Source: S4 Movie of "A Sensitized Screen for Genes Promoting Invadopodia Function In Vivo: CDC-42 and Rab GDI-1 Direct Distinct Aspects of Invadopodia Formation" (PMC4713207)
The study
The authors use the anchor cell of living C. elegans larvae, a uterine cell that crosses the underlying basement membrane to contact the vulval cells, to study invadopodia (small F-actin-rich, membrane-associated protrusions). They knock down or mutate individual genes and film the cell in anaesthetised animals by spinning disc confocal microscopy.

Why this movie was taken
It is the gdi-1 RNAi case in a set of time-lapses that also includes wild type and other treatments. gdi-1 encodes a Rab GDP dissociation inhibitor, a type of protein linked to membrane trafficking; RNAi feeding began at the L1 stage. One anchor cell is seen in ventral view, before the basement membrane is breached. Left: F-actin (mCherry::moeABD, expressed in the anchor cell), in grey. Right: the same fluorescence overlaid with magenta spots, placed by the analysis software using a threshold set from F-actin isosurface renderings; each spot marks one scored invadopodium. Frames are 1 min apart, 24 min in total, played at 10 frames per second. Scale bar 5 µm.

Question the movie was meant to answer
How do the number, appearance and persistence of F-actin invadopodia behave over time in an anchor cell treated with gdi-1 RNAi?

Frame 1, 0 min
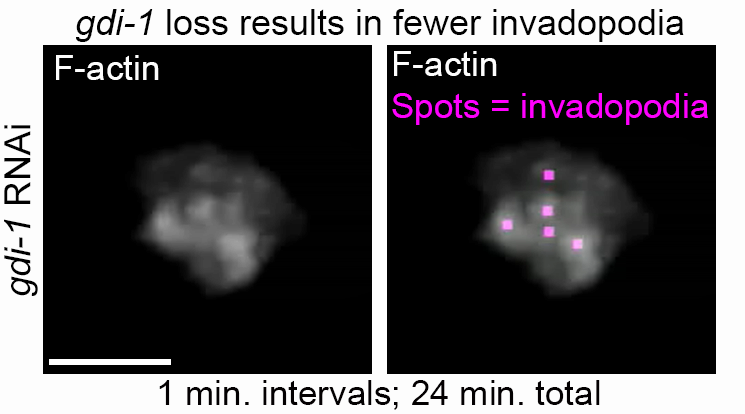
The anchor cell is building F-actin-rich invadopodia on its ventral, invasive membrane, which we view face-on where it presses against the still-unbreached basement membrane. In wild-type anchor cells, other work shows that these protrusions assemble and disassemble within minutes, repeatedly pushing into the matrix until one breaches it. Actin polymerisation supplies the force, but each protrusion also needs membrane and membrane-bound regulators, which are recycled through the endolysosomal system and returned to the invasive surface. Rab GTPases direct such traffic, and GDI proteins extract GDP-bound Rabs from membranes so they can be reused. Depleting gdi-1 therefore probably strands Rabs and slows delivery, and the movie tests whether invadopodia then form less often or persist differently.

At this moment the cell can still make invadopodia: five are scored across a face about 7 µm wide. The moeABD probe shows F-actin unevenly distributed, with two broad, dense patches toward one side, each containing one scored invadopodium, two more in the actin between them, and a fifth in the sparser actin on the opposite side. Much of the signal is diffuse rather than in sharp puncta, so some actin is probably cortical. One frame cannot reveal turnover, or a deficit without the wild-type comparison.

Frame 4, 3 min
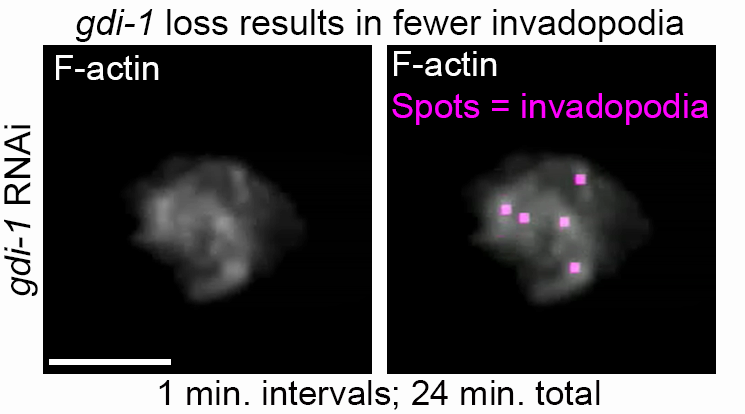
The gdi-1-depleted anchor cell replaces some invadopodia while keeping others: the count stays at five in every frame, but the sites are not all the same. The invadopodium in the sparser actin is no longer scored after one minute. By 2 min another appears elsewhere in that thin region and is scored near the same place at 3 min, so it lasts at least a minute. In the denser half, one central and one marginal site stay within about 0.3 µm through 2 min, so a few may already be two minutes old. The two original patches fade and re-form out of step: one dims at 1 min and recovers at 2 min, as the other weakens and a third, central patch brightens. By 3 min the actin lies in weaker, ridge-like bands. A steady count therefore reflects loss balanced by gain around a few steadier sites.

Actin assembly and disassembly thus still work on a scale of minutes, which fits a trafficking defect that limits supply to the membrane rather than blocking polymerisation, though residual GDI-1 could also explain it. Between 2 and 3 min central invadopodia shift by up to about 1 µm, so replacement cannot be told from drift. Some faint sites may simply be crossing the scoring threshold.

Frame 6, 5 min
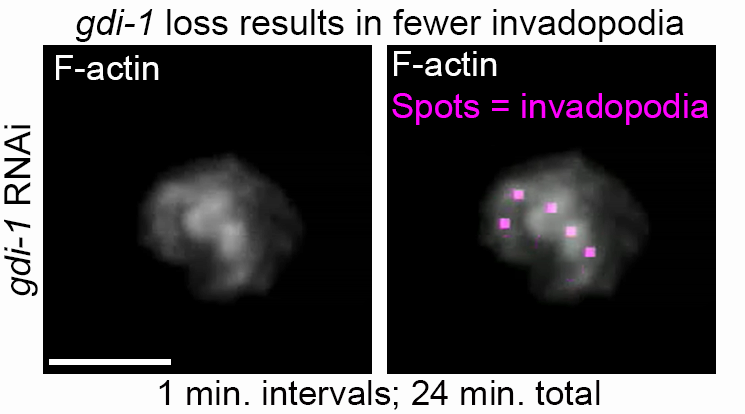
The gdi-1-depleted anchor cell gathers F-actin toward the middle of its invasive face, and the invadopodium within this actin is among the few that hold. The weak bands brighten into a curved band by 4 min, then into two adjoining dense patches by 5 min, together roughly 3 µm long in their densest part. The count rises to six and returns to five. The invadopodium in the sparser actin is gone by 4 min, and one scored in a dim central area at 4 min has no counterpart a minute later. The site in the dense central actin and two near the margin of the denser half keep roughly their places from 4 to 5 min, so some sites outlast a single minute.

Polymerisation therefore still seems vigorous, and bulk F-actin does not predict how many protrusions form, although the densest actin does carry a scored site in both frames. If trafficking is impaired, too little membrane or too few regulators may reach the surface to shape this actin into discrete protrusions, but that is a guess: the broad patches could also be unresolved neighbouring invadopodia, or actin shifting in focus.

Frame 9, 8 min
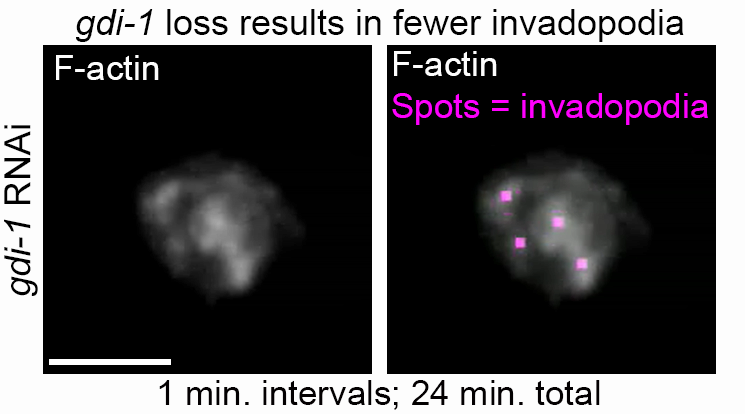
The gdi-1-depleted anchor cell moves its densest F-actin from the middle toward one margin of the invasive face, and the number of invadopodia slips from five to four after a brief six at 7 min. The central patches loosen into a diffuse field by 7 min, while a band running from them condenses into a compact marginal focus. This focus is still dense at 8 min and holds a scored invadopodium near its inner end, so this site has lasted at least a minute. By then actin has also regathered centrally, where it is densest again, and at the opposite margin. An invadopodium scored in the sparser actin at 7 min is gone a minute later.

The cell therefore still concentrates actin locally and keeps some sites. Three of the four invadopodia at 8 min lie within 0.5 µm of one a minute earlier, and a central site has a counterpart that close in every frame since 4 min, although a neighbour arising nearby would look the same. Limited delivery of membrane or regulators might restrict how many mature, though this movie cannot show that. The drop to four rests on one frame, and merging of neighbouring sites could contribute: two invadopodia near the marginal focus, and two in the centre, each become one.

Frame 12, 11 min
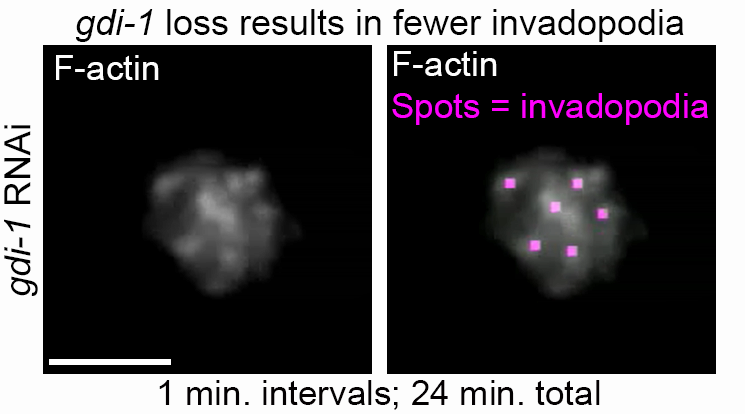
The gdi-1-depleted anchor cell first pools F-actin into one large band, then disperses it into smaller clumps as invadopodia recover from four to six. At 9 min the central and marginal patches join into a branched band across the invasive face, holding three of the four invadopodia, while actin at the opposite margin fades. From 8 to 9 min the cell keeps three sites, one marginal, one lateral and one central, within about 0.35 µm, so turnover is briefly slow. The marginal site, by then at least two minutes old, is unscored by 10 min as its focus breaks down, while the central and lateral ones stay within about 0.5 µm. By 11 min six invadopodia are spread across the face, including one that reappeared at the opposite margin at 10 min.

The dip to four, now seen in two frames, was therefore real in the scoring but reversible. Scored sites were few while actin lay in one band, perhaps because the band draws on a shared pool of actin or regulators, though neighbouring protrusions within it may simply be unresolved. The central site may date back to 4 min, so depletion has abolished neither initiation nor all persistence.

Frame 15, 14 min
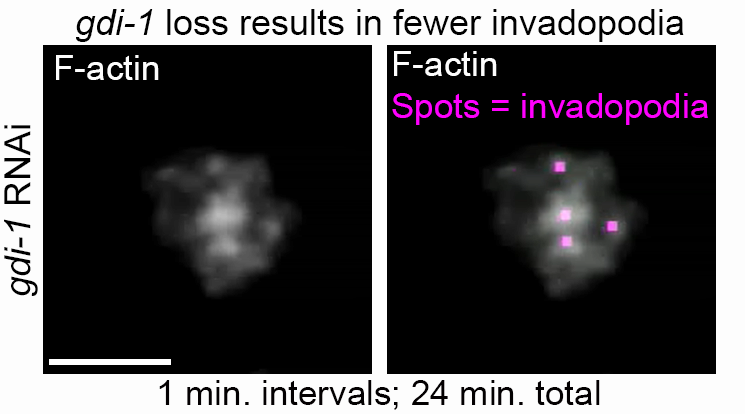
The gdi-1-depleted anchor cell regathers F-actin into the middle of its invasive face, and its invadopodia fall from six to four. By 12 min the scattered clumps have given way to an elongated central band, and one of the two invadopodia on the side opposite the earlier marginal focus is lost. By 14 min the band has condensed into two adjoining dense foci, each with a scored invadopodium. The remaining site on the sparse side has gone, and a marginal site is also lost while another is scored about 1.5 µm away.

The two central sites and one lateral site stay within roughly 0.6 µm in each frame, so they may be the same protrusions, nominally three minutes old. However, the 13 min image repeats the 12 min one, so it shows neither persistence nor turnover for that minute, and the link rests on the comparisons from 11 to 12 min and from there to 14 min.

Fewer sites again coincide with concentrated actin, consistent with competition for a limited supply of regulators or membrane, though merging remains possible.

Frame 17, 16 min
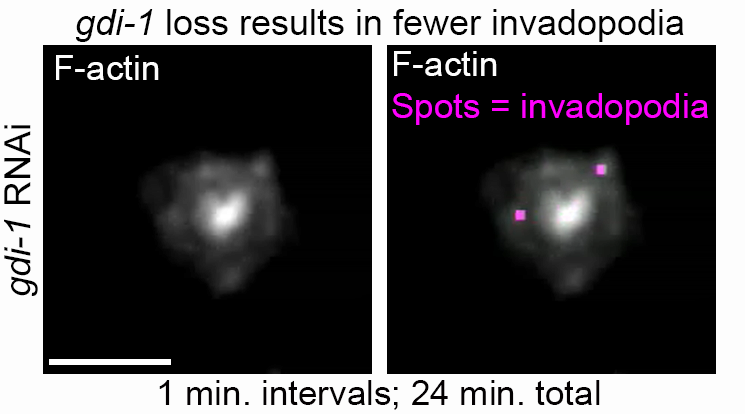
The gdi-1-depleted anchor cell concentrates F-actin into one compact central focus while its visibly scored invadopodia fall from four to three to two, the lowest count so far. At 15 min the two central foci have become one broad patch with a single scored site. By 16 min this has condensed into a focus about 1.5-2 µm across, the densest yet, holding about half of the actin signal as the surrounding face thins slightly. The lateral site stays nearby at 15 min but is gone by 16 min, and both remaining sites are new, so initiation continues.

Peripheral sites are thus lost as actin concentrates, as competition for actin or regulators would predict. However, two is a minimum: the focus saturates the display, where a spot would hardly show, so whether the cell has an invadopodium there is unknown. In every earlier frame the densest actin carried a scored site, which makes one likely here. The focus could be a large protrusion, merged neighbours or cortical actin, and without a basement membrane marker the movie cannot show whether it pushes into the matrix.

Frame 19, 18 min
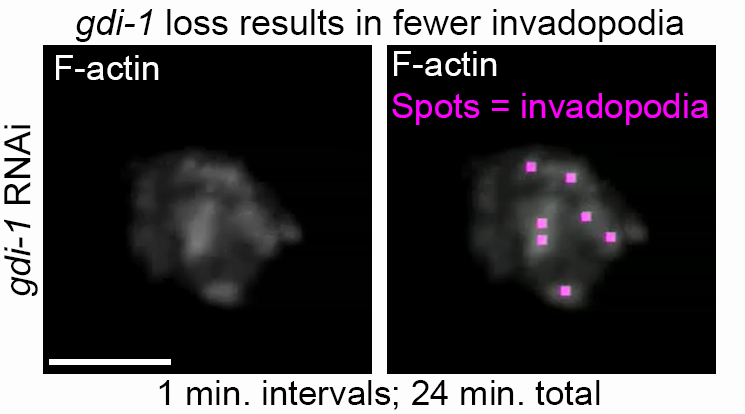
The gdi-1-depleted anchor cell takes apart its dense central actin focus and restores invadopodia across the invasive face, from a visible two to five to seven, the highest count so far. By 17 min the focus has dimmed and stretched into a band, and a pair of invadopodia has appeared at the lateral margin. By 18 min the band is weak and holds two sites about 0.7 µm apart, with other sites spread around the face. Between these frames the whole face shifts by about 0.7 µm. With that removed, all five sites at 17 min have a counterpart within roughly 0.5 µm at 18 min, so the last step is probably gain without loss. One marginal site may have lasted from 16 min.

This again links dispersed actin to more sites, as if disassembly frees actin or regulators for new protrusions. The central site becomes visible once its actin dims, so it may already have been present, and part of the rise from two could be display rather than biology. A changed focal plane could also help, because the face looks broader and dimmer at 18 min. Seven sites show that depletion leaves initiation capacity; any deficit may lie in sustaining them.

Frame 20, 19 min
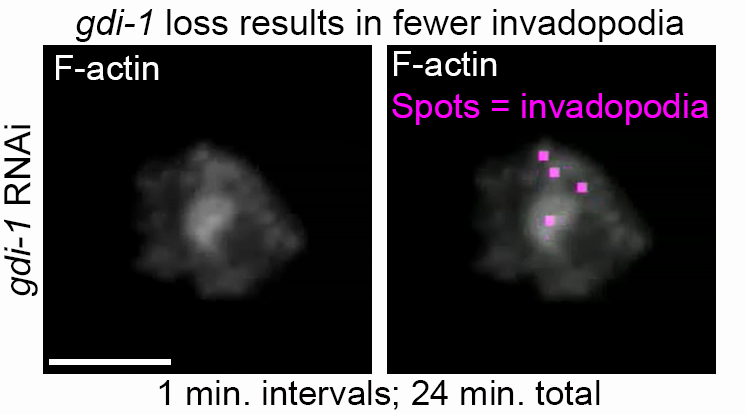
The gdi-1-depleted anchor cell draws F-actin back into a bright central focus and loses its most widely spread invadopodia, so the peak of seven falls to four within a minute. The weak central band thickens into a patch about 2 µm long, still holding a scored site within about 0.3 µm of one of the earlier pair. Both lateral sites and the one at the separate margin disappear. At that margin, the compact actin spot flattens into a dim, broad area, which suggests real disassembly. The remaining three sites cluster between the focus and the adjoining margin; two could be earlier sites shifted by 0.6-0.7 µm, and one is probably new.

Merging could explain the loss of one central site, but not the distant ones. Because the focus is scored this time, the drop is better evidence than the one at 16 min that central concentration accompanies peripheral loss. Competition for actin or regulators remains a guess. The high count was brief, fitting a cell that initiates invadopodia but sustains few.

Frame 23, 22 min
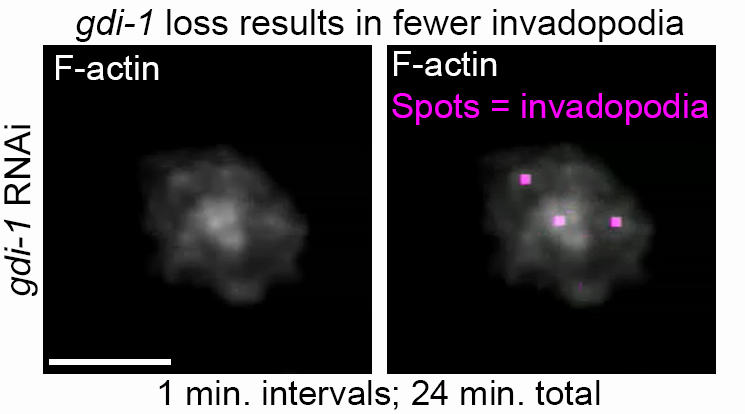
The gdi-1-depleted anchor cell keeps a central actin-rich site while peripheral invadopodia come and go, and the count runs from four to four, then five, then three. At 20 min the central focus is still dense, yet invadopodia are scored at three separate margins, so central concentration does not exclude distant protrusions. This weakens the competition I proposed.

By 21 min the focus opens into a branched band with two sites, next to a lateral actin clump with two more. By 22 min actin has regathered centrally around one site, so fusion, or poorer separation of neighbours, may account for part of the drop. The central and lateral sites shift by under 0.8 µm between frames and may have persisted since at least 19 and 20 min. Another marginal site lasts about a minute before its actin dims, while a new one appears in the sparser actin.

Initiation thus continues and a few sites may be sustained, but which trafficking step limits the rest remains unknown.

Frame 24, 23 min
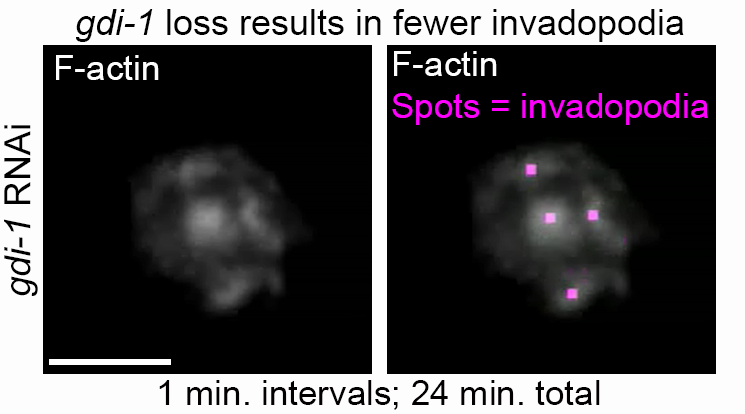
The gdi-1-depleted anchor cell regains an invadopodium at one margin while keeping its central one, and the count rises from three to four. The added site forms where a dim actin lobe brightens into a clump, so local polymerisation probably drives it. The same lobe held a scored site at 20 and 21 min, less than 0.5 µm away on the last occasion, so this may be renewed assembly at a favoured place, or one weak protrusion crossing the scoring threshold, rather than a wholly new site. Meanwhile the elongated central patch rounds into a focus about 1.5 µm across, and actin between the centre and the lateral side gathers into a short ridge.

The central site and the one in the sparser actin each move by 0.5 µm or less, partly with a slight shift of the whole cell. They are probably the same protrusions, making the central one at least four minutes old. The lateral site moves about 1 µm, so replacement is equally possible.

A peripheral gain beside a compact centre again argues against simple competition. Over the movie, the cell initiates repeatedly, with visible counts between two and seven, but seems to sustain few sites; calling this a deficit requires the wild-type comparison.

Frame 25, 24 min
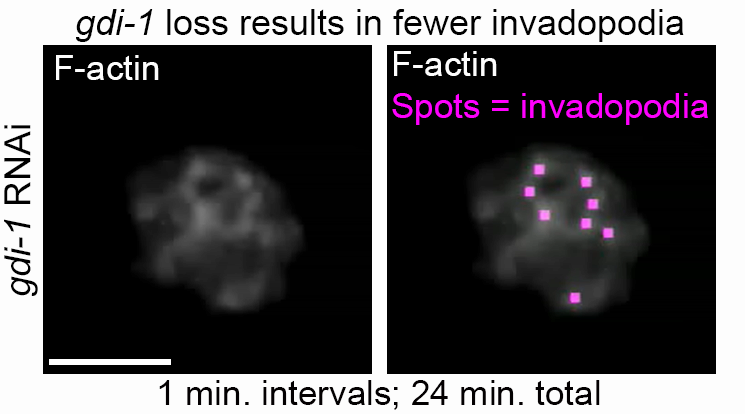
The gdi-1-depleted anchor cell loosens its compact central focus into a network of thin actin ridges and doubles its invadopodia from four to eight, the movie's highest count. All four earlier sites have a counterpart within about 0.5 µm, so this is gain without clear loss, and the central site may now be at least five minutes old. Three of the additions lie along the lateral ridge, where one scored site becomes a chain of four about 1 µm apart; the fourth lies between the centre and the nearby margin.

Focus disassembly may free actin or regulators for new protrusions, but a slightly different focal plane could also separate neighbours previously scored as one. Actin clumps at the opposite margin remain unscored.

My earlier range becomes two to eight. Depletion leaves the cell able to start many invadopodia at once, but whether these last is unseen, and the average deficit can be judged only against wild type.

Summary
The anchor cell presses F-actin-rich invadopodia against the basement membrane. Polymerising actin supplies the force, and other work finds that membrane must also be delivered to the protrusions; Rab GDI, under control of a vulval cue, supports that traffic [PMC7815685]. GDI proteins extract GDP-bound Rabs from membranes for reuse [PMC13303518]. No trafficking marker is shown here, but the study reports in a companion gdi-1 RNAi movie that PI(4,5)P2-rich membrane goes astray to lateral and apical membranes.

The treated cell kept initiating and losing invadopodia within minutes. It held five from 0 to 3 min, then four to six through 14 min, while actin repeatedly pooled and dispersed. A central site may have lasted from 4 to 10 min. At 16 min actin condensed into a very dense central focus, with only two invadopodia visible. The focus loosened and the count reached seven at 18 min, then four at 19 min as the centre brightened again. Central and peripheral sites coexisted from 20 to 23 min, arguing against simple competition. At 24 min the actin opened into ridges and the count reached eight. Breaching cannot be judged without a basement membrane marker.

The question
In this cell the visible count ranges from two (16 min) to eight (24 min), averaging about 4.8. The wild-type cell filmed the same way averages about nine, so this pair agrees with the movie's title that gdi-1 loss gives fewer invadopodia. The wild-type face is only about a fifth larger, which does not explain the difference. Actin here often lies in broad patches; the wild-type cell shows more separate small spots.

Linking sites that stay within 0.5 µm, the treated cell gains about three per minute, much as wild type does, but a typical site lasts one frame against two (mean 1.6 against 2.6). The lower number may therefore reflect shorter persistence more than rarer initiation. This is one cell of each kind: whole-face shifts, merging and the repeated 12-13 min image (also in the wild-type movie) limit lifetimes. The minimum at 16 min is uncertain, because a spot on the saturated focus would hardly show.

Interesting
1. Visible counts tend to be lower when actin is more concentrated, even without the 16 min frame. This could be competition for actin or regulators, merging of neighbours, or shifting focus. The wild-type cell also builds a very dense focus, at a margin, but keeps it from about 20 to 24 min, whereas the densest one here dims within a minute. Confidence in the association is moderate, in any cause low. Test with faster volumetric imaging, a membrane marker and a CDC-42 activity sensor in treated and wild-type cells.

2. Sites may start at a near-normal rate but last less long. Misdirected membrane could starve young protrusions of the supply that stabilises them; cell movement or noisier scoring could mimic this. Confidence is low with one cell each. Image F-actin with a PI(4,5)P2 marker every few seconds in many cells, and ask whether sites that receive membrane last longer.

3. The central site seems to outlast most peripheral ones, from 4 to 10 min and, if a 0.7 µm shift of the face at 17-18 min is removed, from 17 to 24 min. One marginal lobe is also scored again and again from 17 min. Both suggest locally favoured sites. Confidence is low, because replacement nearby would look the same. Locally photobleach or ablate these places and ask whether invadopodia return there preferentially.

